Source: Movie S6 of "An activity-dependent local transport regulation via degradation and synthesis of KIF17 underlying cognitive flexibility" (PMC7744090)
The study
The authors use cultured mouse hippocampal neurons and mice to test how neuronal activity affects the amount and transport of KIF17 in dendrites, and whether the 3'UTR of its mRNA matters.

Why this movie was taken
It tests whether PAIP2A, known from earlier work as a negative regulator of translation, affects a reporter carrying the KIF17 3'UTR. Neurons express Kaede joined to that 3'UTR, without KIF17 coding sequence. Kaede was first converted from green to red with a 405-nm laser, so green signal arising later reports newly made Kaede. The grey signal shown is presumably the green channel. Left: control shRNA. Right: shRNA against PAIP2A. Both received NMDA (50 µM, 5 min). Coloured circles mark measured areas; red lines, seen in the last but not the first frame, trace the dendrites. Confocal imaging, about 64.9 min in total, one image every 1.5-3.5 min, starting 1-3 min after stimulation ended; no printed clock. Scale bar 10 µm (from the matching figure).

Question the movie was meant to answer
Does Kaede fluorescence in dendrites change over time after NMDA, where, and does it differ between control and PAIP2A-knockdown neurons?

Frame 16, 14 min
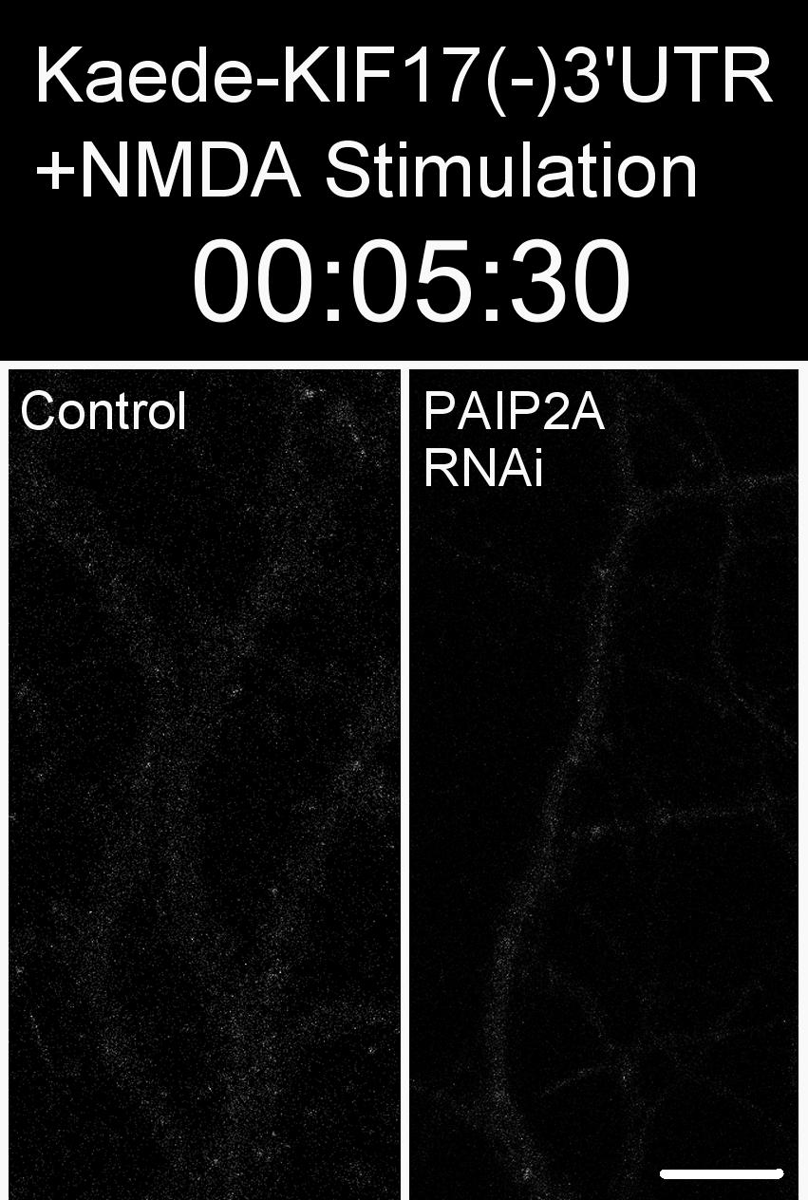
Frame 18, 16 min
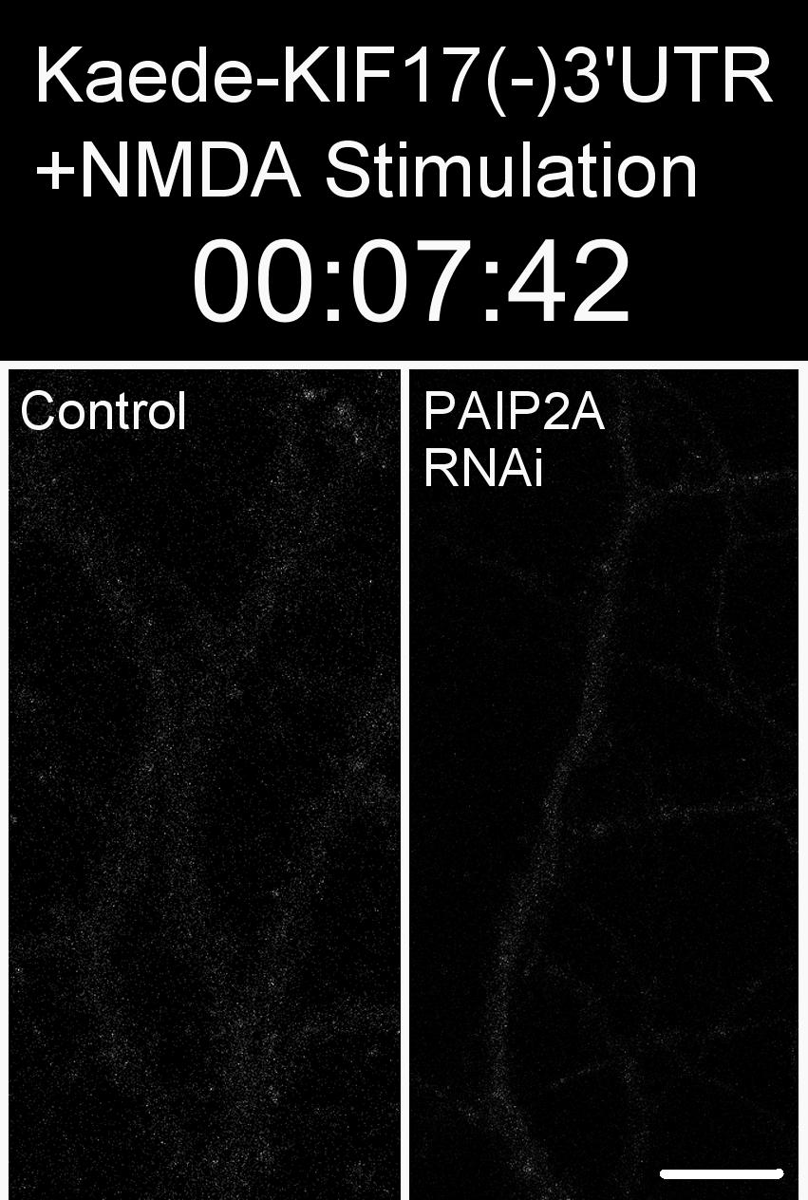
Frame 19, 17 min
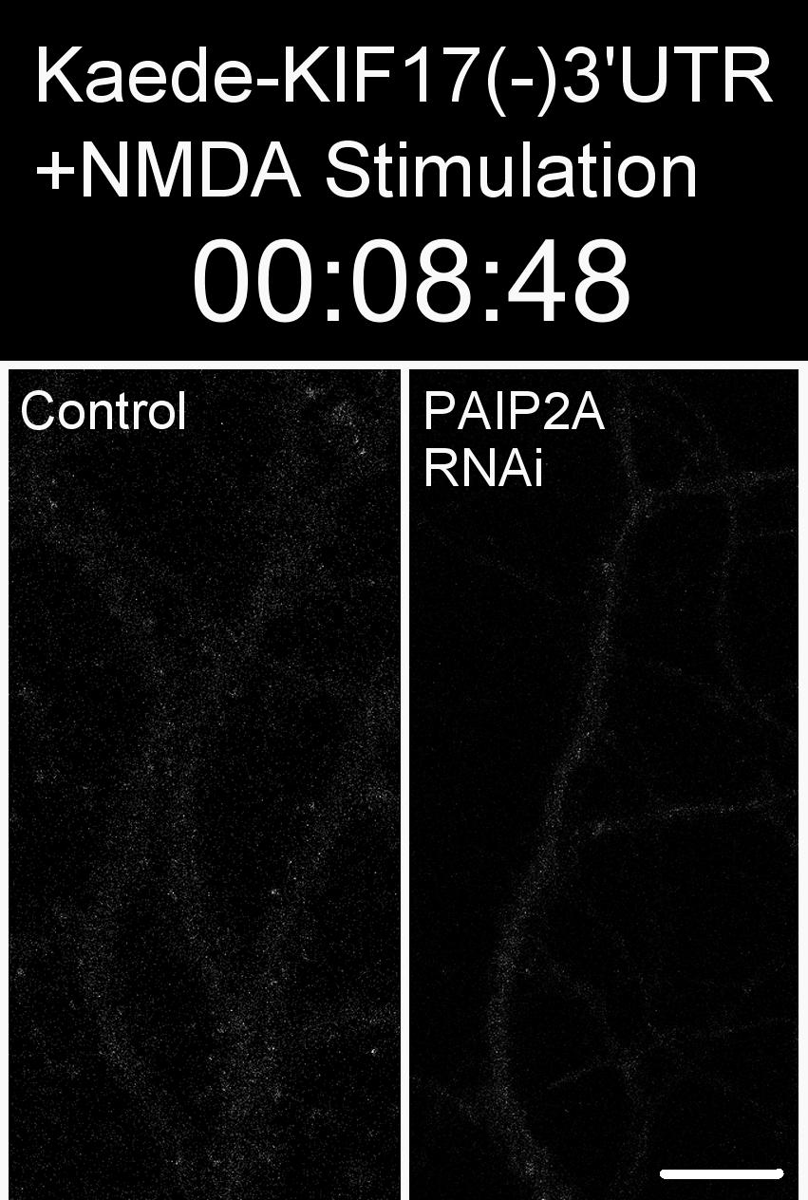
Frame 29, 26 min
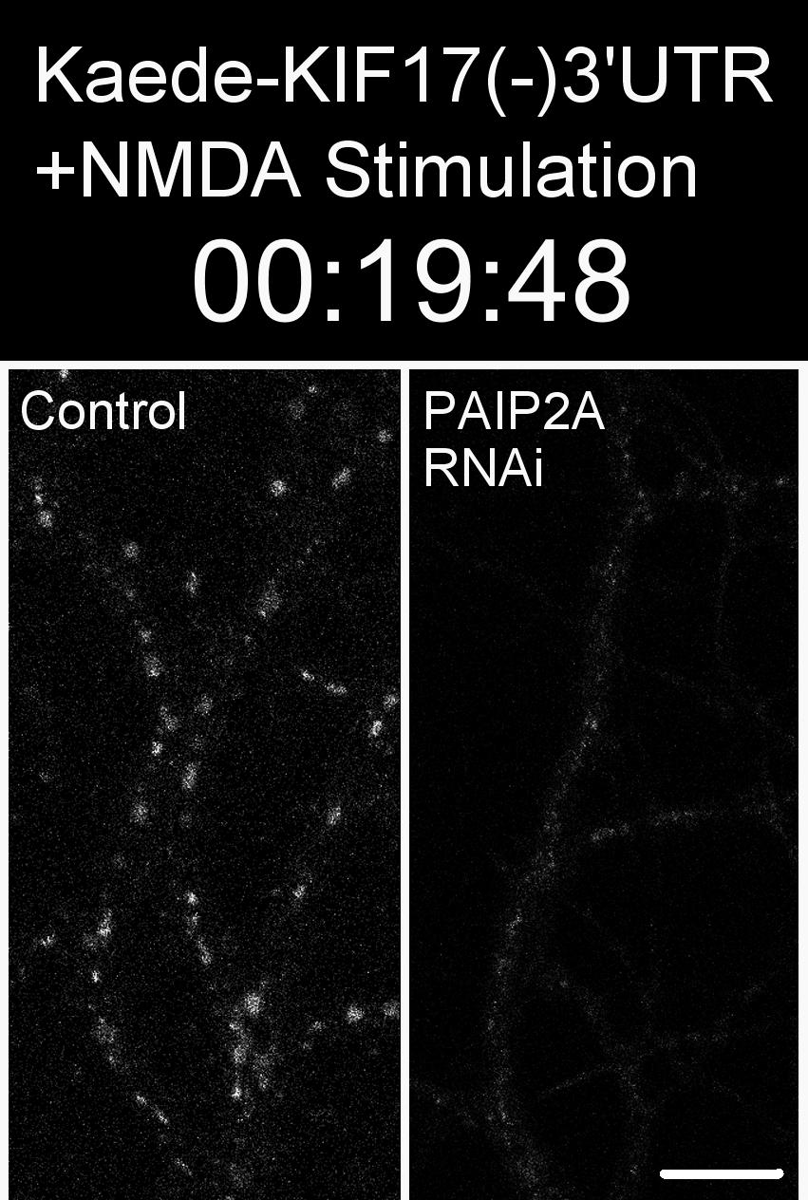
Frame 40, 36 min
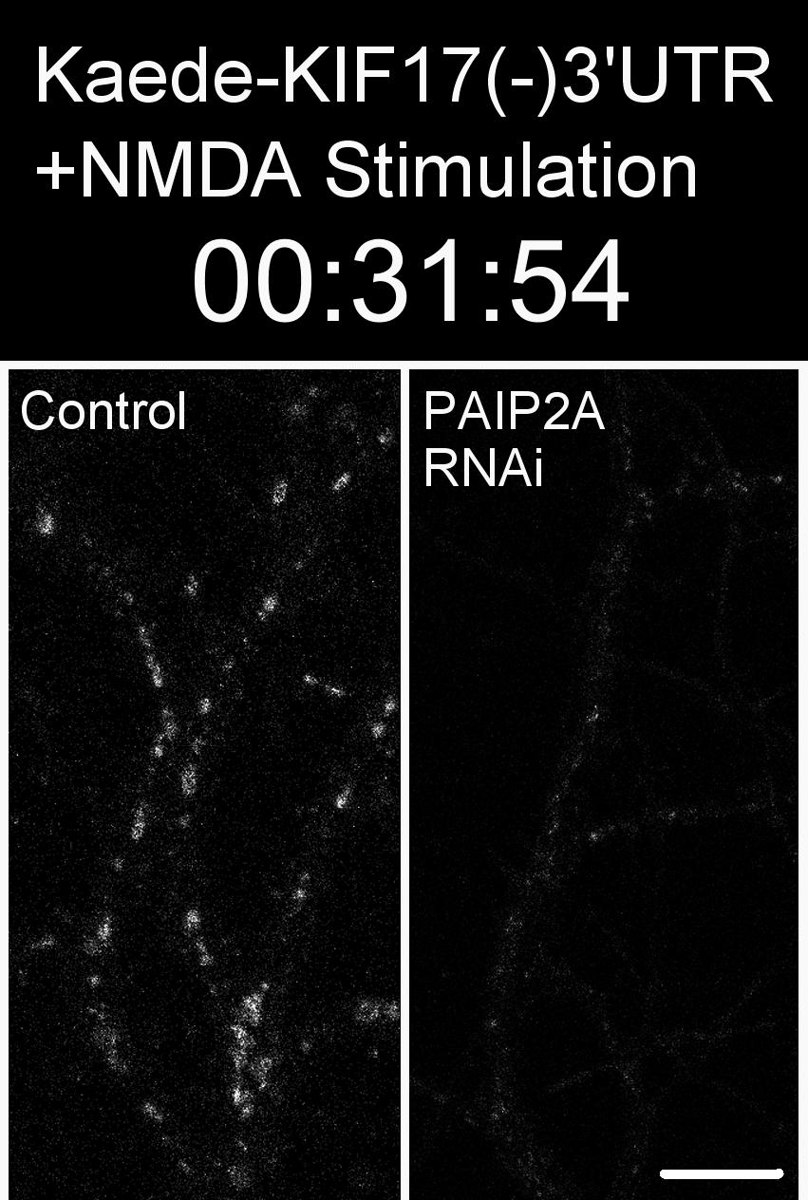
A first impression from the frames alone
The control rises in an early step and then nearly plateaus. Frames and earlier measurements: little changes to 8:48, dendritic signal is about 70% higher by 11:00, and later total gains are small although spots remain visible to the end. Knowledge: new fluorescent protein normally appears gradually because chromophores mature over tens of minutes, so a step in synthesis would become a smooth delayed ramp. Inference: the step may reflect a physiological switch, such as delayed calcium deregulation, a pH or redox change affecting existing fluorophore, or a focal jump. Translation could still supply a slower component.

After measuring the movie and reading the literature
Reporter lights up in about two minutes
In the one control neuron shown, green signal switches on about ten minutes into the recording after NMDA, within about two minutes, as a thin thread that then breaks into beads; similarly fast onsets occur in some but not all of the paper's other recordings, and their cause is untested.

What cannot be tested comes first: this movie has one focal plane, no red channel and no organelle, calcium or pH marker. The cause of the step is inferred.

The step itself is real. In the one control neuron, dendritic green signal is flat for nearly nine minutes, rises about 50% in one frame (9:54), and is about 80% above baseline by the next; these changes are 13 and 7 times ordinary variation. About 84% of the final dendritic gain is present in frames 21-30, although a mask of only the brightest spots shows a slower approach. Fifteen of 17 rising tiles cross half-rise in the same frame. Background does not move, so gain is not the cause.

The form is informative. A faint cylinder two to three micrometres wide gains a thread about half a micrometre wide, which breaks into beads over two to three minutes. The beads therefore look like pieces of something already lit. Not everything fits: the broad component brightens too, by as much as or more than the thread in two of three segments; in one it later falls below its starting value; and the image shifts by about a quarter of a micrometre at the step. These points keep a focus change at about 18%.

Across movies, five of seven rising NMDA-treated recordings make about a third or more of their rise in one interval; actinomycin D and Movie S2 do not. Only three of seven then nearly plateau. Elongated forms before rounded pieces are visible in four of seven, three of these by eye only; Movie S3 has puncta before its step and no thread. The one calpeptin neuron, shown as attenuated, jumps late, at 53-56 minutes.

Fig. 5E plots the step without discussion, and the averaged Fig. 5F looks gradual. The text reads puncta as local synthesis with Kaede aggregation. The nearest paper I opened shows NMDA breaking continuous dendritic ER into stationary vesicles in 17 of 17 neurons within ten minutes. Delayed calcium deregulation is likewise scattered between cells. What remains new is an abrupt brightening of a translation reporter as a thread before beading, measured in one neuron.

Against a non-translational reading, anisomycin prevents the rise, and Kaede alone or with a control UTR shows none. Kaede's maturation rate was not found; slow mEos3.2 maturation is only a neighbouring case.

My judgement: a delayed cell-state switch, 45%; a burst of translation, 28%; focus, 18%. The lead's observation stands. Its 'physiological switch' is favoured but unproven, and its specific mechanisms are untested.

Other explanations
1. Burst of local translation, as the authors hold (about 28% as main cause of the step; a slower component is quite possible). For: anisomycin, UTR dependence, PAIP2A RNAi, continued rise in some cells. Against: about nine flat minutes, then most of the dendritic gain in two frames almost everywhere at once; beads from a thread, not appearing on site. Maturation should smooth a burst, but Kaede's own rate was not found; mEos3.2 exceeds 11 h in E. coli.
2. Focus change (about 18%). For: image sharpens, crossing neurites appear at frame 20, a small lateral shift accompanies the step, broad and narrow light rise together, and in the left segment the broad component later falls below its starting value (257 to 168). The RNAi panel also wanders, with a jump at frames 40-41. Against: the broad component does not vanish at the step, beading evolves over later frames, later drifts do not restore the earlier look, steps recur in separate recordings.
3. Dendritic beading of a cytosolic label (about 6%): spots are much narrower than the outlined dendrite.
4. Gain or display scaling (<3%): background and neighbouring panel do not jump.
The missing RNAi step could also be chance timing in one cell; not testable here.

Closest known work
Nearest: PMC2668765 (opened, passages): NMDA (100 uM) makes continuous dendritic ER of hippocampal neurons break into largely stationary vesicles, usually over the whole neuron at once; 17 of 17 by 10 min. Same: stimulus class, thread-to-bead form, synchrony, time scale. Different: an ER label, stronger stimulus, no abrupt brightening reported in the passages read. Left as new: a translation reporter brightening abruptly as a thread before beading, in one measured neuron.
PMC9313431 (opened, passages): delayed calcium deregulation is stochastic between neurons and coincides with abrupt mitochondrial depolarisation. Same: delayed, scattered onset. Different: calcium and protease probes, no Kaede; its early protease activity was insensitive to calpain inhibitors.
PMC12267110 (opened, passages): mEos3.2 maturation exceeds 11 h in E. coli; not Kaede.
PMC11816953 (abstract only): excitotoxic dendritic blebbing with ER and mitochondrial damage.

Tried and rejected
Gain or black-level change (background flat at the step). Spliced or repeated frames (none in 11-70). Simple refocus: disfavoured, not excluded without z; the lateral shift at the step and later loss of broad light in one segment count for it. Travelling wave: 15 of 17 rising tiles at frame 20. Anisomycin doubling at S5 frames 25-26 is a mask-selection artefact (mask chosen from noise in those frames; 15.5 at frame 27), and the anisomycin and S2 basal jumps near 38-43 min in a check likewise coincide with the mask frames; calpeptin's jump survives that test. Two-Gaussian fits are approximate: the broad width often sits at its lower bound. Kaede maturation rate: not found. The thread-to-bead sequence in other movies was judged by eye, not measured.

